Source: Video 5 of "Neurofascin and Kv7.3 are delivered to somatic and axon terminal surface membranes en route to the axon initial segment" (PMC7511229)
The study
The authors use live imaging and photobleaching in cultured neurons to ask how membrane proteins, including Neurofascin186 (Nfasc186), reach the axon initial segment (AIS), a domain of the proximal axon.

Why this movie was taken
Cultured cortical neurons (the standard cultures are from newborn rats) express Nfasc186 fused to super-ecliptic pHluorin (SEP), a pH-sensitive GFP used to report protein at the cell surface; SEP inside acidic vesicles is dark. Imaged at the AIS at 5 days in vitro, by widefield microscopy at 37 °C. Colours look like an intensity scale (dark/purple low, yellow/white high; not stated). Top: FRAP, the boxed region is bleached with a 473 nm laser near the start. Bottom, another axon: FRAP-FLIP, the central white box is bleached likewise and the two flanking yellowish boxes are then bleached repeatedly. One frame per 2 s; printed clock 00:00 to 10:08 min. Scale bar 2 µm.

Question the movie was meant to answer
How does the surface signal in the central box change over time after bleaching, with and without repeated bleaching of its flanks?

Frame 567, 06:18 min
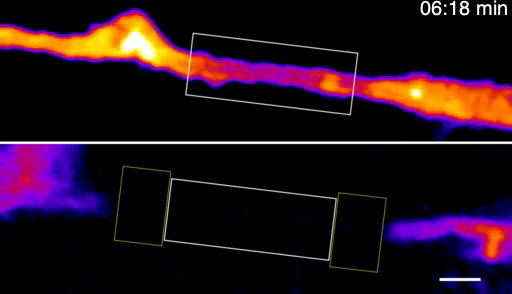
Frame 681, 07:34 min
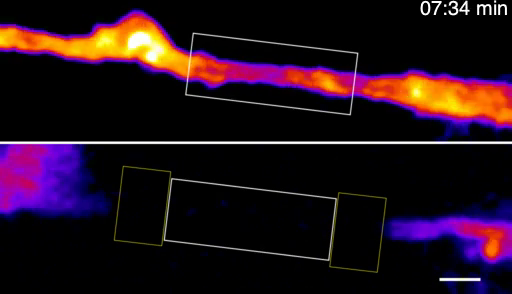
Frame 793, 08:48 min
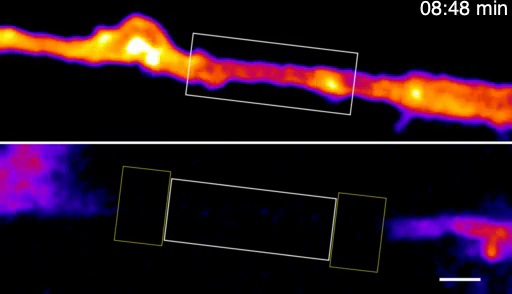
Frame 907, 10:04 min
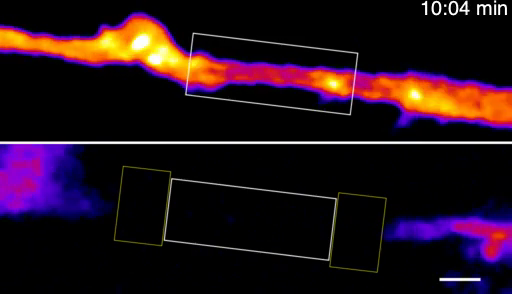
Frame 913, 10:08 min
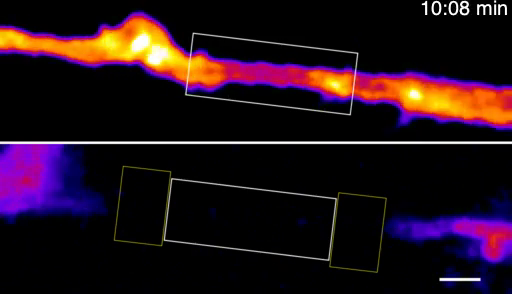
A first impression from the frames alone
Dim-centred bulges travel one way along the axon, widening the surface membrane as they pass. Seen: the shaft widens locally by about 15-30%, its centre dims, both edges move outward, and the membrane settles back behind. All three bulges move in the same direction at roughly 0.1-0.3 µm/s. All fall in the last 3.5 min, although the bright shaft beyond the swelling could have revealed earlier ones. Known: large cargo can transiently expand a thin axon against actomyosin tension. Inference: a large unlabelled organelle passes beneath Nfasc186-labelled AIS membrane, which must stretch or unfold. A peristaltic actomyosin wave is an alternative. The AIS scaffold is often pictured as stiff, so reversible widening there is notable. The late clustering could be chance or a response to light.

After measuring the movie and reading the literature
Hollow bulges travel along the young axon's start
In one cultured axon, five short bulges, most with clearly dim centres, travelled the same way and briefly widened its surface by roughly a tenth, at most about a quarter to a third, with little change in surface label per stretch, as expected if large unlabelled bodies were squeezing through.

First, the limits. What moves inside is untested: there is no organelle marker, membrane dye or motor drug in these movies. All counts come from one axon, and the hollow form was not seen in any of four other movies opened, only one of which was measured for width.

A cultured cortical neuron at five days is building its axon initial segment, and surface Neurofascin186 outlines its membrane. The reader's three bulges are there (3 of 3). After removing duplicated frames, inverting the colours and straightening the upper axon, kymographs show five clear tracks, all left to right: three left of the swelling, two through the bleached segment. Some may be one object seen twice (inference).

Bulges are 1-2 um long and move at 0.19-0.34 um/s. Median widening is 6-12%; only one peaks near 25-32%. Centres dim 8-23%. Shifted paths give zero, though event paths were chosen for widening and dimming, which inflates amplitudes. A new central dip appears in five of seven profiled segments; one event is only flattened and one had a dip beforehand. Relative edge slopes mostly hold, but absolute gradients fall about 10% in two segments. Defocus is unlikely; flattening remains possible.

Summed signal across the axon stays within 2% in four of five tracks and rises 5% in the fifth; before-and-after profiles vary up to 10%. So the same surface label is mostly spread over a wider outline. Stretching, unfolding and reshaping all predict this.

The best explanation is large unlabelled bodies pushing through; dark spots travel inside the left shaft. Actin waves move at 2-3 um/min and appear once or twice per hour, too slow and rare. A cargo-free contractile wave is not excluded. Anterograde direction is probable only.

The left shaft was silent for about five minutes, which could be light stress or chance. In Video 2 one unbleached axon shows a travelling widening over 22 um at 0.30 um/s, +19%, but without a dim centre and with more signal. It supports moving widening, not hollowness or conserved label.

The paper uses this movie for recovery only, and its stills stop before the clearest bulge; Figure 4 and two of its supplements were opened, others not. Expansion of axons by large cargo, then myosin-dependent constriction, is known from a review I opened, not the original. What is left is two passages through Nfasc186-bearing membrane of one young initial segment, with label per length measured.

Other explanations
1. Peristaltic actomyosin wave without cargo: about 12%. For: one direction, widening, and Video 2's widening without a dim centre. Against: discrete dark spots and short bulges. The needed test, myosin inhibition, cannot be run.
2. Actin (growth-cone-like) wave: about 5%. For: widens neurites, travels anterogradely. Against: 2-3 um/min and 1-2 per hour, against 0.19-0.34 um/s and five tracks in about three and a half minutes.
3. Travelling local defocus, twist or flattening: about 10%. For: integrated signal nearly conserved; absolute gradient drops about 10% in L3 and M2b. Against: new central dips in five of seven segments and mostly unchanged relative edge slopes. Flattening is not excluded.
4. Compression, display scaling, drift or path selection: about 3%. Selection inflates amplitudes, but the tracks are visible in unselected kymographs and by eye.
5. Light stress as the trigger: compatible with cargo. For: silent left shaft for about 5 min. Against: Video 2's widening begins at about 90 s in an unbleached axon. One axon cannot decide.

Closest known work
PMC7565476 (opened) is nearest: a review stating, from its reference 45, that live super-resolution imaging showed passage of large cargo causes a transient radial expansion of the axon followed by myosin-II-dependent constriction. I take reference 45 to be Wang et al. 2020, J Cell Biol, which was not found in the searches and not opened. Same: moving local widening and recoil. Left as new: two tracks inside a segment the authors call AIS, seen through surface Nfasc186, with label per length measured; cargo unseen.
PMC7563147 (opened): review citing Wang et al. 2020 for radial contractility and transport efficiency.
PMC4805541 (opened): actin waves widen neurites and travel anterogradely; 2-3 um/min, before axon formation.
PMC7105375 (abstract only): actomyosin periodic skeleton controls axonal expansion and contraction.
PMC6131297 (abstract only): axon diameter fluctuates with organelle distribution.
Whether the original paper also covered the AIS was not checked.

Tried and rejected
First centreline was contaminated by box lines and clock and was rebuilt. A straight-line search was dominated in width by early post-bleach threshold crossings; late centre-intensity hits were mostly stronger rightward, and the leading leftward ones fell at the times of rightward events, but some weaker leftward hits (for example right shaft, 448 and 550 s) were not explained. L1 and R1 were not counted (widening 2-3%). The reader's refutation test, unchanged total signal per length, nearly holds, but reshaping of already labelled membrane predicts the same, so it does not refute cargo. The other half of that test, organelle coincidence, cannot be run. The lower axon's stub kymograph was unusable. Links L1 to M1 and L3 to M2 through the swelling are inferred.

